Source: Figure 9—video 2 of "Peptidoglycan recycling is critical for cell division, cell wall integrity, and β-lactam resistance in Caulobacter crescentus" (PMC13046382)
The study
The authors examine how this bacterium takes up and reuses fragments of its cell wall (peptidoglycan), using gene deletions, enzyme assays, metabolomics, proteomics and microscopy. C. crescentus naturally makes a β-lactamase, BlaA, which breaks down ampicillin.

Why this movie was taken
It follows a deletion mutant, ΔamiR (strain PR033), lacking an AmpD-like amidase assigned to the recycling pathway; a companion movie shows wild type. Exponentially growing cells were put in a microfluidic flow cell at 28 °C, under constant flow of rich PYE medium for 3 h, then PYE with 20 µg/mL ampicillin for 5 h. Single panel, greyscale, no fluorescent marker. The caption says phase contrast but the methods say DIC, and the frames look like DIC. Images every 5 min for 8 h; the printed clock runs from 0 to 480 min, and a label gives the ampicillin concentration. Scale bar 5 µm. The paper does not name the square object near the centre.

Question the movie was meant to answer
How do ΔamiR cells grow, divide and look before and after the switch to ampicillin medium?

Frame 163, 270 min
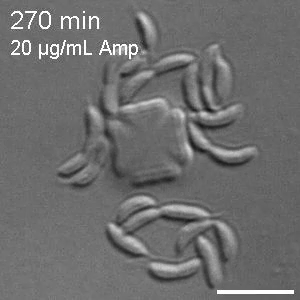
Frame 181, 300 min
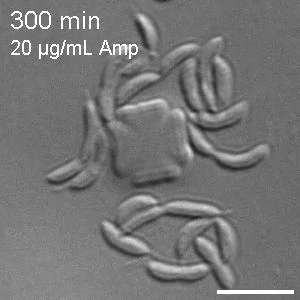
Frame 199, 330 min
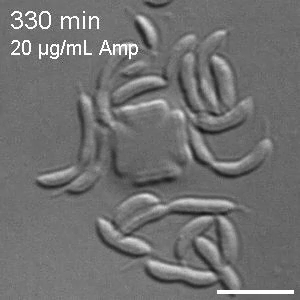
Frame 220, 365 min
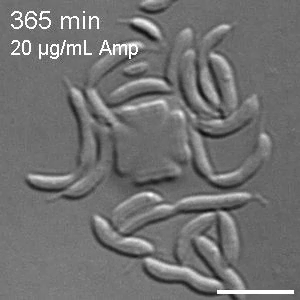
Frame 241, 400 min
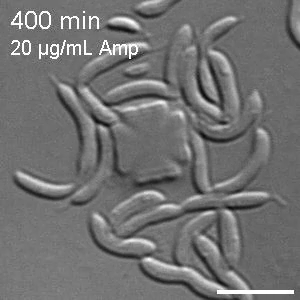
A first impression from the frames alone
Side-wall elongation also seems to slow in ampicillin, by different amounts in different cells. Earlier notes stress delayed septation, but the lengths suggest slower elongation too. The cell beside the object goes from roughly 5 µm (270 min) to over 9 µm for both halves together (400 min), a doubling time of very roughly 150 min. Drug-free cells divided every 60-90 min. The bottom cell gains only about a fifth between 330 and 400 min, and the cell over the object reaches only about 5 µm some 155 min after separating. Cells limited for wall precursors could fail at septa first and still elongate slowly. In E. coli, some β-lactams are known to drive futile wall synthesis and breakdown, which would raise the demand for recycling. That this happens here is a guess.

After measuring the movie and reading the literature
Recycling mutants lengthen more slowly in ampicillin
In one movie of bacteria unable to reuse wall fragments, five of eight tracked cells lengthened more slowly in a low ampicillin dose than any tracked drug-free mutant or drug-treated normal cell, mostly after the first hour.

The limits come first. There is one ΔamiR field, no mock switch and no complemented strain, and most cell-by-cell comparisons do not exclude zero change. What survives is a group contrast.

A Caulobacter cell that cannot recycle its wall fails to divide in mild ampicillin. Does it also lengthen more slowly? I traced cells pole to pole in both movies. Without drug, six ΔamiR tracks doubled in length in 82-123 min, median 93. In ampicillin, eight took 100-286 min, median 144. Eight wild-type tracks in the same drug took 84-124 min, median 89. Five of eight treated mutant tracks were slower than every track in both control sets; three were not. Mean rate fell 32%, or 22% without the two least readable tracks.

The change is mostly late. In the first hour only one of six tracks was slow; later windows were clearly slower. The beside-object cell drifts from about 110 to 195 min. The claim that cells slow by different amounts is weaker: the extra spread largely rests on the same two tracks.

The first reader's baseline needs repair, since dividing every 60-90 min is not a length-doubling time, and the bottom cell leaves the frame after about 350 min. Some automated measurements went against me: where poles touch neighbours, tip-finding reversed or erased the effect, and area masks were inconsistent. With free tips alone the slowing reappears.

Two of three measured filaments widened, so part of the lost length may be growth redirected into width; the DIC width proxy is crude.

Cause is untested. Precursor shortage alone fits poorly: UDP-MurNAc is very low in drug-free ΔamiR, which still lengthens about normally; sugars do not rescue it; and in related mutants a late precursor rises under ampicillin. Futile cycling was never measured; similar wall composition in stationary cells does not test it. I favour ampicillin impairing synthesis beyond the septum, perhaps including medial elongation, at about even odds. E. coli expanding without wall insertion cautions against certainty, and length or crowding may contribute to late slowing. 'Side-wall' is unproven.

The paper reports swelling and failed division here, and lateral growth effects at elevated doses; I found no elongation rate in it. The nearest study reports slow growth of ΔsdpA in cephalexin. What is new is a modest single-cell measurement in one mutant and one field.

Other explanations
1. Precursor shortage alone (about 15%; may contribute). For: UDP-MurNAc is a few percent of wild type in ΔamiR; UDP-sugars fall further with ampicillin in ΔampG and ΔsdpA; a delayed onset would also fit a draining pool. Against: drug-free ΔamiR lengthens about like wild type (median 93); GlcNAc and MurNAc do not rescue ΔamiR on ampicillin, though MurNAc uptake is unknown; pentapeptide precursor rises in related mutants. But GlcNAc did rescue ΔsdpA and ΔampG in that study.
2. Futile synthesis and breakdown (about 10%). Turnover under drug was not measured; similar ΔamiR and wild-type muropeptides are from stationary, apparently untreated cells and do not test it.
3. Crowding, confinement, or slowing that comes with great length (about 15%). For: slowing is mainly late, as cells become long and packed; the over-object cell is wedged. Against: dense wild type does not slow; the bottom cell slows while short and uncrowded. Long undivided wild-type cells are not available, so length dependence is untested.
4. General sickness (overlaps with the best explanation). Nodules appear late in the bottom cluster; slowing precedes them in some cells.
5. Tracing error or selection of traceable cells (about 10%). Individual intervals often include no change; free-tip automation supports the sign.
6. Time in chamber or switch itself: no mock; wild type on the same schedule did not slow.

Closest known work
Nearest: PMC11980594 (opened). Same organism and pathway; time-lapse of ΔsdpA in ampicillin (filaments) and cephalexin ('initially grew slowly for 3 h, followed by growth cessation and eventual lysis'); precursor pools fall with ampicillin; GlcNAc rescues. What is left as new: single-cell length-doubling times for ΔamiR before and during ampicillin, with wild type alongside, and the late onset.
PMC8009875 (opened): A22, fosfomycin and mecillinam change surface-to-volume dynamics in E. coli; it cites work where partial wall inhibition makes cells wider and longer. Differs in species and drug.
PMC10350831 (opened): E. coli envelope growth nearly unperturbed when wall insertion stops; the opposite outcome.
PMC8429850 (opened): FtsZ-dependent medial elongation in Caulobacter; mecillinam widens cells. No recycling mutant.
The E. coli futile-cycle paper was not found.

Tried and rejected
Area growth by gradient mask: inconsistent between windows and thresholds. Automated refinement at both poles: kept only for free tips; the disagreeing values are listed above. Width in all orientations: DIC shear bias. Division interval as baseline: not a length-doubling time. Bottom-cell gain 330-400: leaves the frame. My first comparison omitted U1's drug-free segment and used a wild-type 'drug-free' track running 30 min into drug; both corrected. 'Spread tripled' dropped. Immediate slowing at the switch: not supported.

